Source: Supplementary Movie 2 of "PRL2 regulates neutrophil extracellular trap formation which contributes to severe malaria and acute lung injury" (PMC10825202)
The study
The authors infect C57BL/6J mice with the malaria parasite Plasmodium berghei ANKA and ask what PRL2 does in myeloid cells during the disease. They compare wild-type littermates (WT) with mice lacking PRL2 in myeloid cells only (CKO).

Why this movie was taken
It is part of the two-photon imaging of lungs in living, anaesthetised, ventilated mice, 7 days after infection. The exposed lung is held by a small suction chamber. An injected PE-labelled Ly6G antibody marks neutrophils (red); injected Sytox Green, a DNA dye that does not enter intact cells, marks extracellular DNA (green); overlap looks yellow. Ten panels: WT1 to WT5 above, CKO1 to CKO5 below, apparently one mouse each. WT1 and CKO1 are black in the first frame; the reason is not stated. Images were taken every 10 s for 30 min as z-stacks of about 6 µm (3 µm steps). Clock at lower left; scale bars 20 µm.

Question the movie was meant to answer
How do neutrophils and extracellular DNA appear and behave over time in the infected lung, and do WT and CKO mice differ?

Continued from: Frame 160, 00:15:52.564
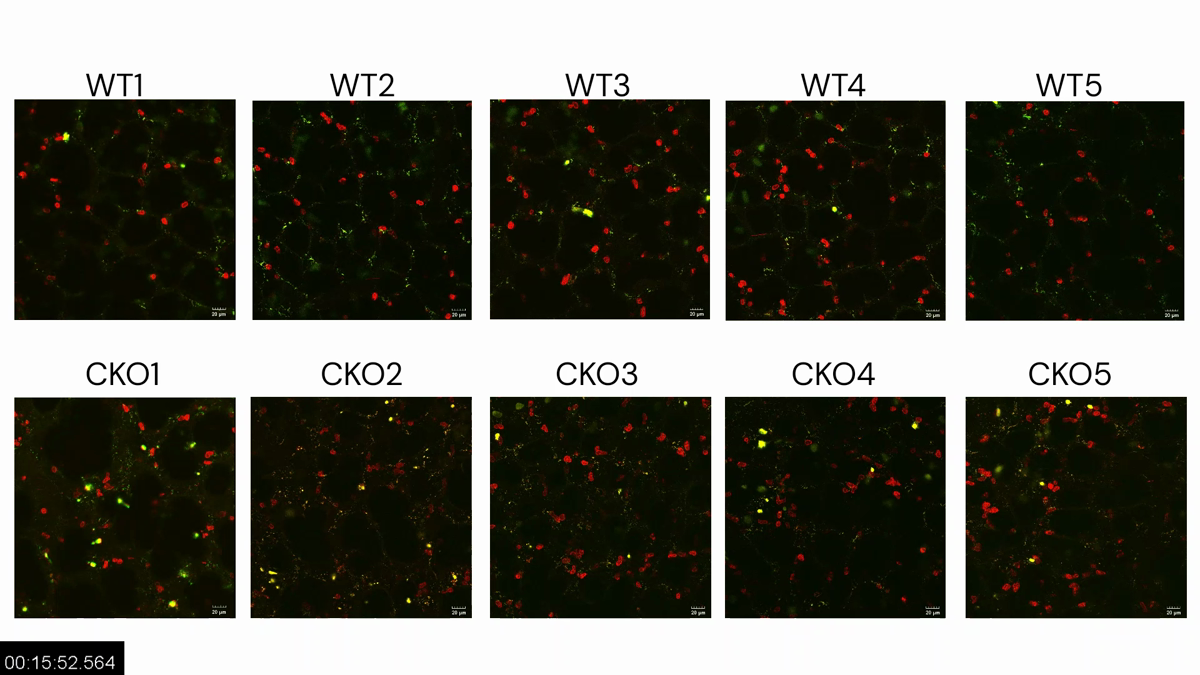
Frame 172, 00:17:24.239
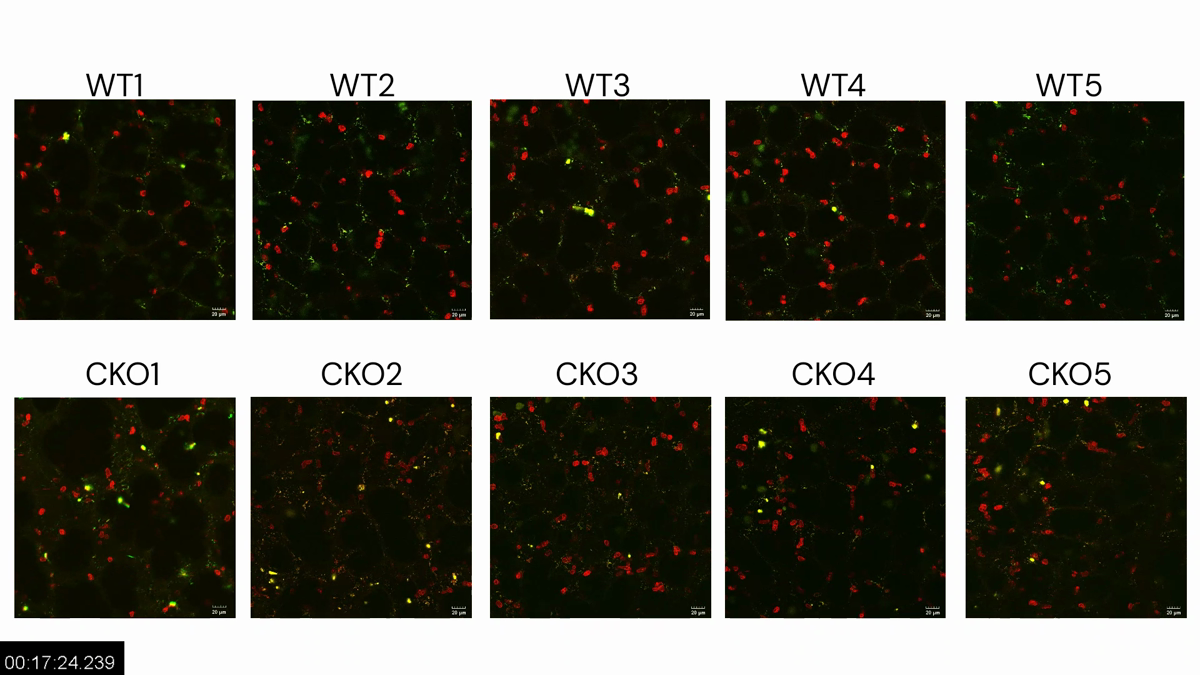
Neutrophils let go of several earlier holding sites and collect at others, so crowding is again local and reversible. In WT4 the late burst disperses: its tight group on one side breaks up, and by 17:24 cells are spread along other septa. CKO4's central chain is down to a few neutrophils at the capillary junction, with others now nearer its anchored bodies and in a lower septum. CKO5's side cluster and the cells beside its middle fixed body also thin. WT2 instead gains a short file of neutrophils, while CKO3 keeps cells along its lower septa, making that a longer-lasting holding region. Redirected capillary flow plus reversible adhesion probably explains this.

Contact with anchored bodies varies. In CKO4 a neutrophil touches the upper double-positive body around 16:53 and soon leaves. In WT1 the neutrophil against the compact body remains but shows less and less of itself, probably as it slips out of the imaged depth, and in CKO5 the lower body still has a neutrophil pressed to it. None of these bodies visibly fragments. CKO1 loses the lower Sytox-bright pair and the neutrophils beside it, so these were probably briefly lodged cells or fragments. No neutrophil visibly expels DNA, and turnover continues in both genotypes.

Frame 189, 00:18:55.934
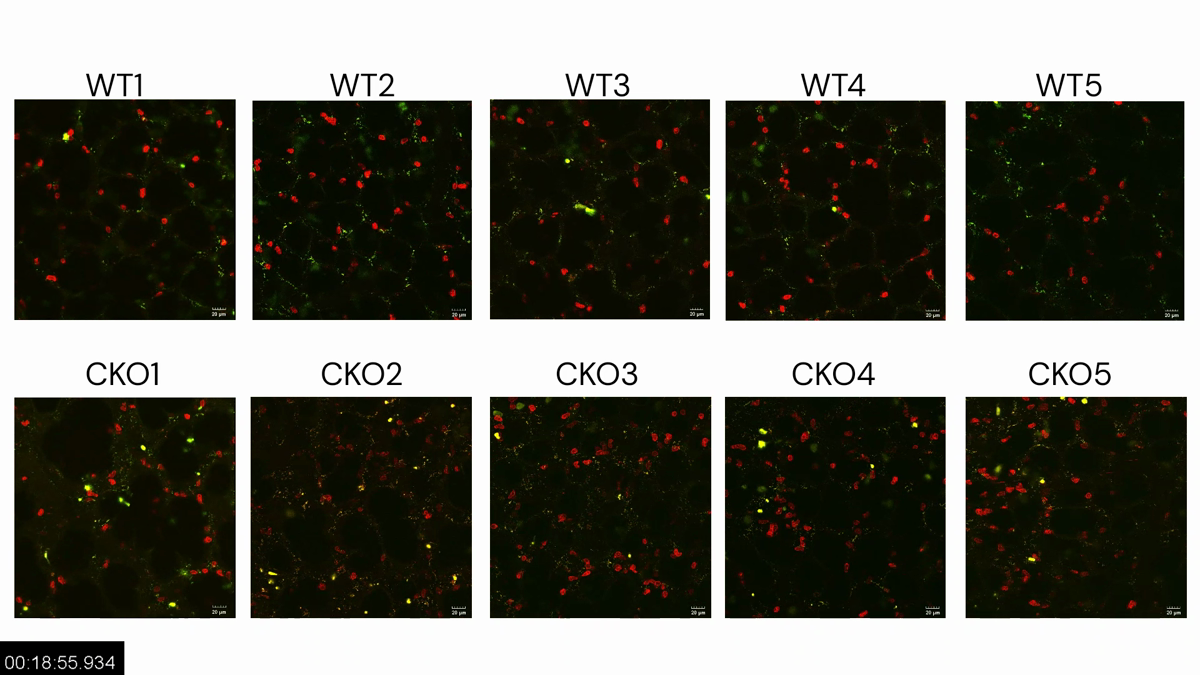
Neutrophils again leave some capillary segments and are held in others, so the crowding moves without resolving. WT2's short file is gone. WT4's lower septum empties by about 18:25, yet at that moment a fresh file of neutrophils runs along the central septum up to the fixed body, and within half a minute it has broken into separate groups. In CKO4 neutrophils collect below the anchored bodies from about 17:55 and form a loose group by 18:55. CKO5 regains a cluster at the side where cells had thinned. This recurrence suggests that some segments are repeatedly narrow, sticky or prone to slow flow. CKO3's lower septa keep neutrophils throughout, supporting a longer-lasting holding region, though individual cells may be replaced.

In WT1 a second neutrophil settles against the compact double-positive body from about 18:25, on the side opposite the first, and stays. In WT3 a neutrophil beside the large body leaves within a minute. That body remains anchored but looks thinner; bending, rotation or a depth shift is as likely as loss of DNA. No neutrophil visibly expels DNA, and local retention occurs in both genotypes.

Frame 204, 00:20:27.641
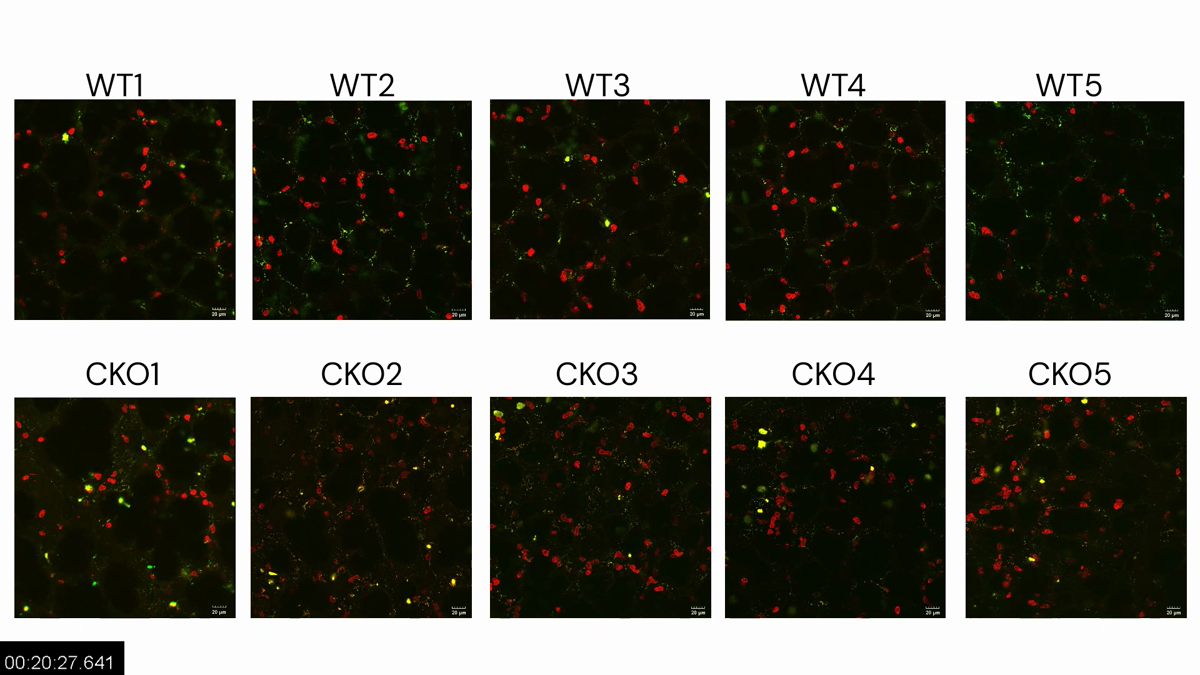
WT3's large double-positive body, anchored until now, has given way. It thins and shortens by about 19:57, and by 20:27 its usual site is empty. A compact, bright double-positive body now sits further along, against a neutrophil that was already at that spot. The elongated body probably detached, or retracted and rounded up, before being carried a short way to lodge beside the neutrophil. Alternatively, it left the imaged depth and a separate body arrived. Either flexible NET material or a deformable dead cell could do this. The earlier thinning now looks like the start of this loss rather than simple bending. The contact does not show uptake by the neutrophil.

In WT4 neutrophils line the central septum past the fixed body around 19:26, then bunch in a lower septum and loosen, as in earlier queues. CKO4's bodies stay anchored and CKO3's lower septa stay occupied. No neutrophil visibly expels DNA, and one remodelled WT body says nothing about genotype.

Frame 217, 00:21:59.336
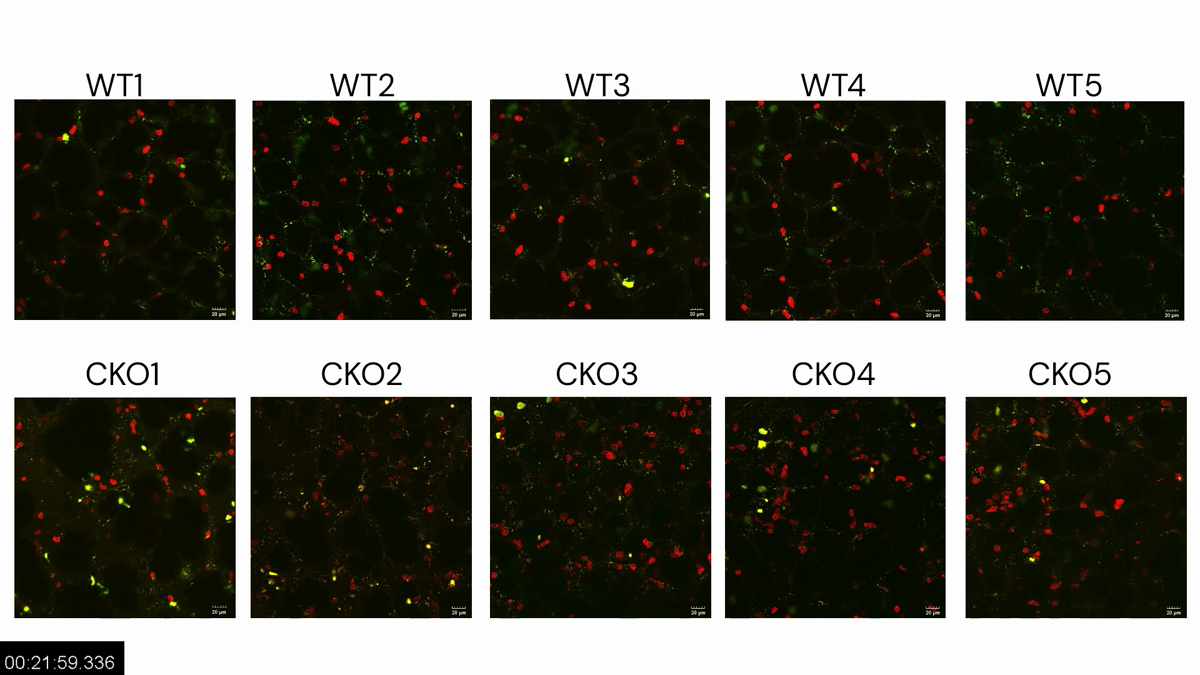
WT3's double-positive body did not stay lodged: it moved on through the septa, strongly deforming as it went. By 20:58 it is drawn out, with small pieces near the neutrophil and a strand further along. It then becomes one long, bent band, and later a thick body with a thin trailing tail. By 21:59 it has compacted into a rounded body with its bright area about what it was before it left. This near-continuous sequence makes a separate arrival or simple depth shift less likely. It covers roughly 100 µm beyond its stop at 20:27, most of it within a minute, which suggests flow pushing pliable material through narrow capillaries until it jammed, as a dead cell or a chromatin clump might. Crawling is probably too slow to explain this. The stretching is therefore not evidence of fresh NET release.

CKO3's lower row of neutrophils breaks up, leaving cells mainly toward one side, so that holding region loosens too. WT4 thins apart from a group in a lower side septum, while CKO4's paired bodies stay anchored. In WT1 the neutrophil beside the compact body stays put and another touches its far side. CKO1's Sytox-bright bodies again change sites. No consistent genotype difference appears.

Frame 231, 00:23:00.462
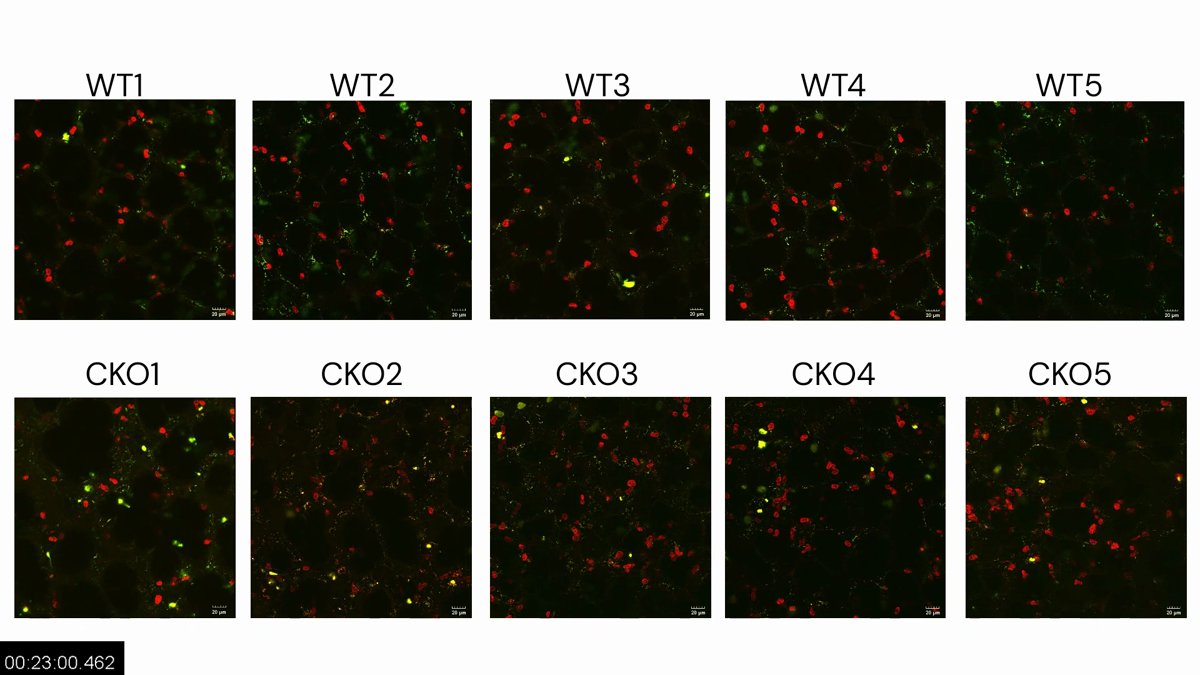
WT3's travelled double-positive body has now stopped: its main mass keeps its new site for the full minute, and a smaller double-positive streak sits just behind it along the path it came. The neutrophils nearby largely leave and others collect along a septum on the opposite side of the neighbouring alveolus. That fits pliable material driven through capillaries until one was too narrow or too adhesive to pass, with a fragment trailing, though what it is remains unresolved. The departing neutrophils suggest that it neither holds nor attracts them strongly, at least over this minute. WT1 shows the opposite: one neutrophil remains beside the compact double-positive body.

In WT4, neutrophils line up in the septum beside the fixed body by about 22:30, then spread out, while a group stays in the lower side septum. WT2's lower septa also thin. CKO4's paired bodies stay anchored as neutrophils regroup below them, and CKO5 keeps a loose central group. CKO1 loses its tailed lower Sytox-bright body while others appear elsewhere, probably fragments or dead cells lodging and leaving, or depth shifts. No neutrophil visibly expels DNA, and turnover continues in both genotypes.

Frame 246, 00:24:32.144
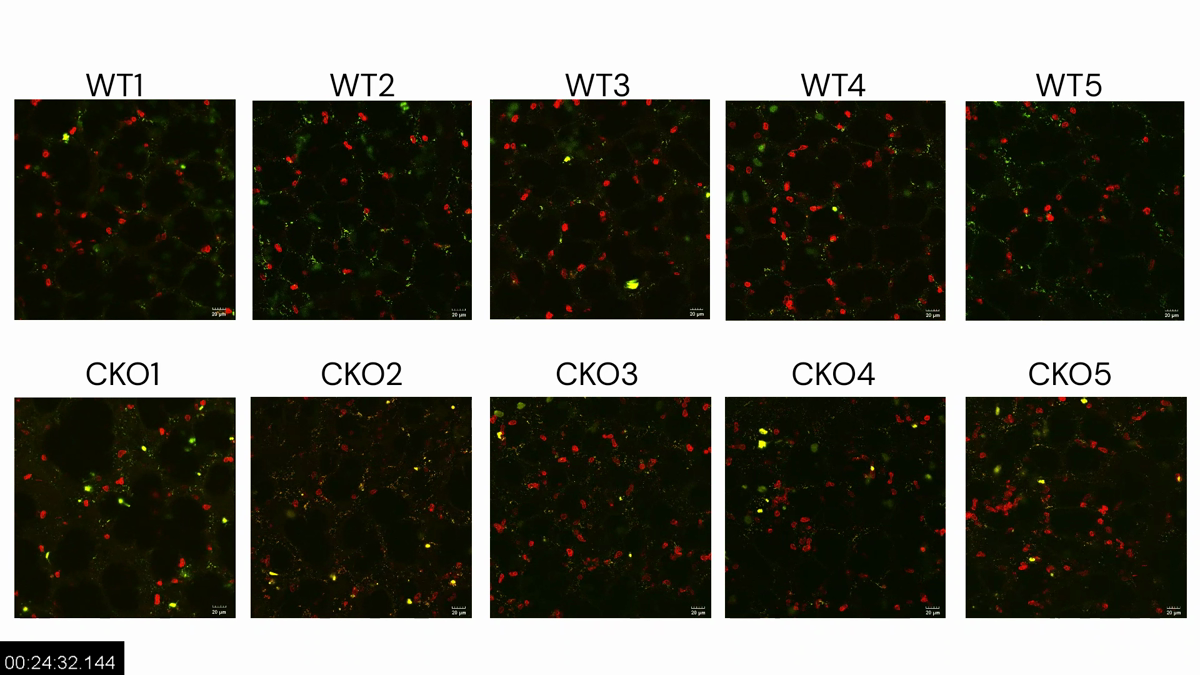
WT3's lodged material is gathering itself together. The smaller streak behind the main double-positive body slides up to it by about 24:01, curls against it, and by 24:32 is no longer separate, while the main mass is broader with a ragged edge. Flow pressing a trailing fragment into the plug would explain this; the changing edge is not evidence of fresh DNA release. Neutrophils leave the septum across the neighbouring alveolus while others appear elsewhere, so traffic continues around the plug.

In WT4 a tight group in a lower side septum is present throughout, still there at 24:32, as other cells occupy septa nearer the fixed body. WT5, usually sparse, gains neutrophils around a central septal junction. CKO5's side cluster grows from about 23:31 and by the end has joined into a branched chain along the septa, denser than its earlier jams. Neutrophil 'trains' in lung capillaries have been linked to reduced blood flow in another injury model (PMC12077900); flow is not measured here. In WT1 one neutrophil still sits beside the compact body. CKO4's paired bodies stay anchored. No neutrophil visibly expels DNA, and retention, brief and prolonged, occurs in both genotypes.

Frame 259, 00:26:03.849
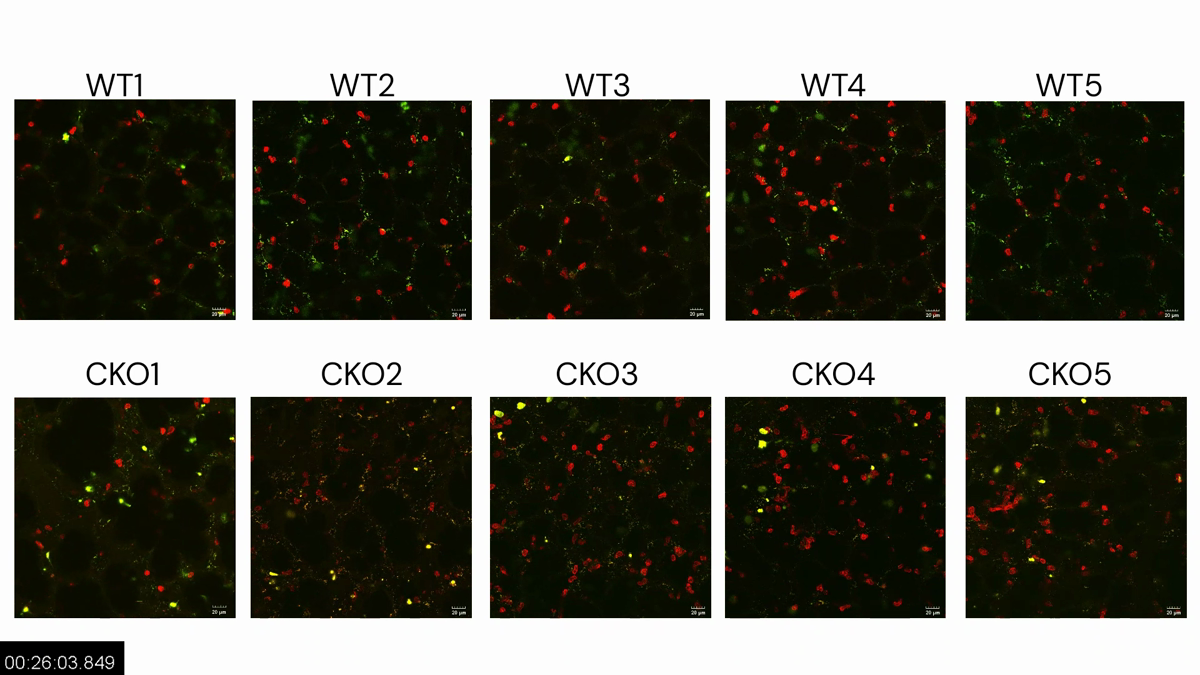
WT3's double-positive body comes free again. Around 25:02 it is larger and elongated, with a cleft along its length, and between one image and the next, before 25:33, it is gone. It had been wedged for about four minutes, so it was not stopped for good. Given its earlier squeezing journey, flow probably pushed it onward, although its exit is not seen and a depth shift is possible. It leaves no obvious deposit, unlike the patch in CKO1, and neutrophils there also become sparser.

WT4 fills instead: from about 25:33 neutrophils queue in an upper septum, and by 26:03 a curved file reaches the fixed body. In another WT4 septum a small double-positive body lodges for about half a minute, spreads into a ragged fan and vanishes, probably a dying cell or fragment torn loose. WT5's central group and many WT1 cells disperse. CKO4 gains neutrophils around its still-anchored paired bodies, while CKO5's branched side chain stays dense. Smooth oval bodies at CKO3's edge peak in brightness at 26:03, but this rides on a roughly one-minute rhythm and a gradual rise, so regular depth shifts probably contribute. No neutrophil visibly expels DNA, and the strongest new queue is in WT.

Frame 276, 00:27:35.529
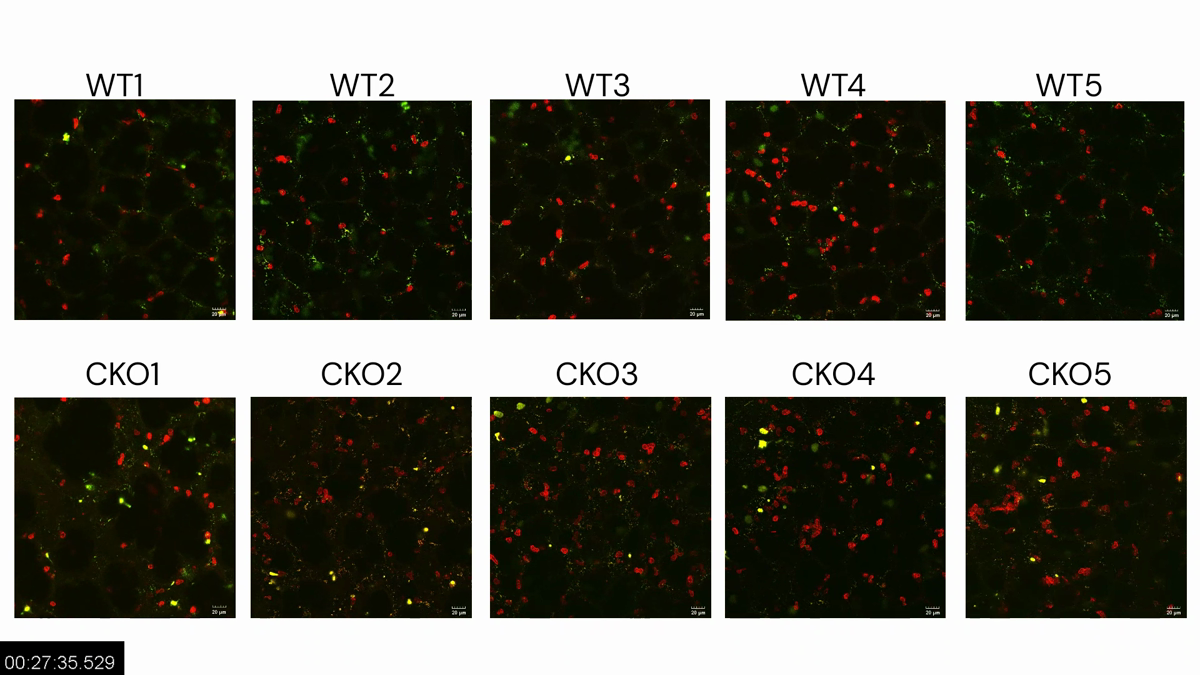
Neutrophils drain from some capillary segments and jam in others, in both genotypes. WT4's curved file draws back from the fixed double-positive body but remains a row of several cells in the same septum to 27:35. Lower septa fill briefly around 27:04 and empty again, and by 27:35 a loose knot sits below the body. The file may be feeding cells downstream, but I cannot trace individuals. WT3, sparse after its large body vanished, regains neutrophils along one septum, so those vessels still carry or admit cells. That body does not return.

In WT1 the neutrophil that has sat beside the compact double-positive body since about 18:25 starts to move away along the septum from about 27:04. If it is one cell, it stayed some eight minutes and then left at crawling speed, leaving the body unchanged. CKO5's branched chain stays packed throughout, so this is sustained accumulation rather than another brief jam. CKO4 keeps a central clump as its paired bodies stay anchored, and a small group appears in CKO2. CKO1 gains neutrophils beside Sytox-bright material at one side.

CKO3's edge bodies swing in brightness about once a minute yet stay brighter overall than earlier, so single dips mean little. No neutrophil visibly expels DNA.

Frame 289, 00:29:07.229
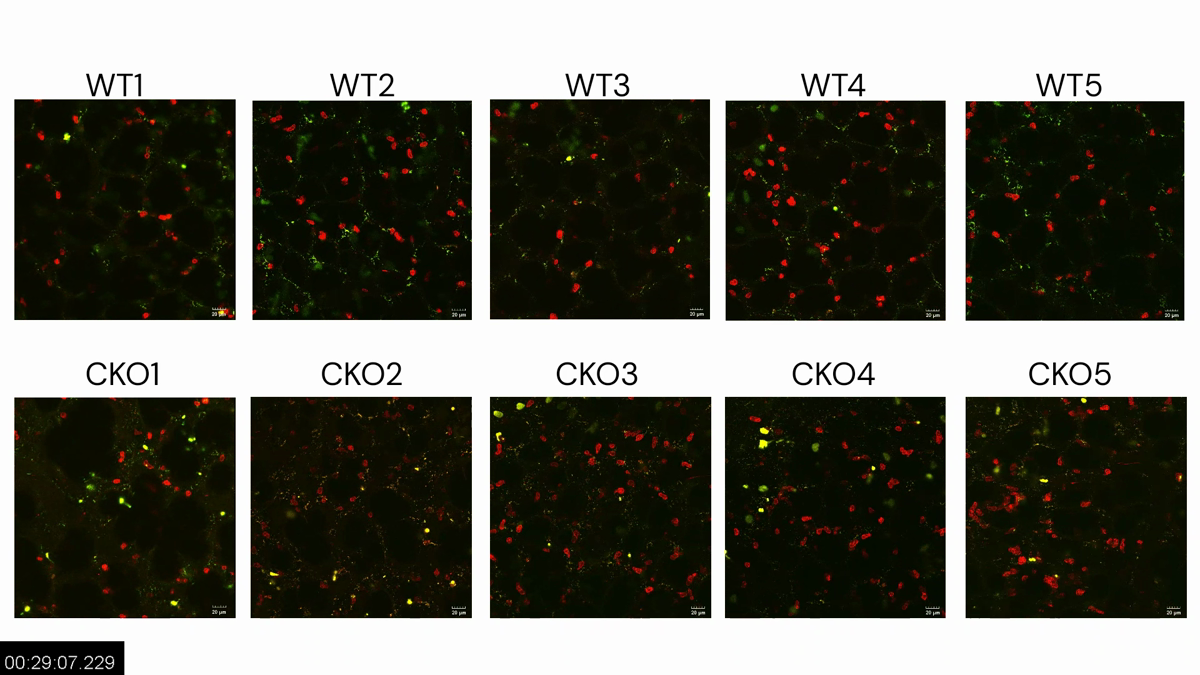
Neutrophils sharing the same capillary bed are held for very different times, so retention depends on the local site or the individual cell. In WT3 one slightly elongated neutrophil, with a small Sytox-positive spot at one end, keeps its place for the full 90 seconds while most nearby cells leave. Adhesion or a tight capillary fit could hold it, and the spot may simply be wall-bound DNA.

WT4's file next to the fixed body persists to about 28:06 and is gone by 28:36. Cells then occupy lower septa, but the knot below the body partly remains. WT2 gains neutrophils by the end.

CKO2's small group and CKO4's central clump disperse, the latter into a looser row below the anchored paired bodies. CKO3's neutrophils regroup from central to upper septa. CKO5's side cluster thins as others collect beside a lower double-positive body; recruitment or a jam could explain this. CKO1 loses the neutrophils and Sytox-bright material at one side together, as if cleared from one vessel or depth. No neutrophil visibly expels DNA, and no genotype-specific behaviour appears.

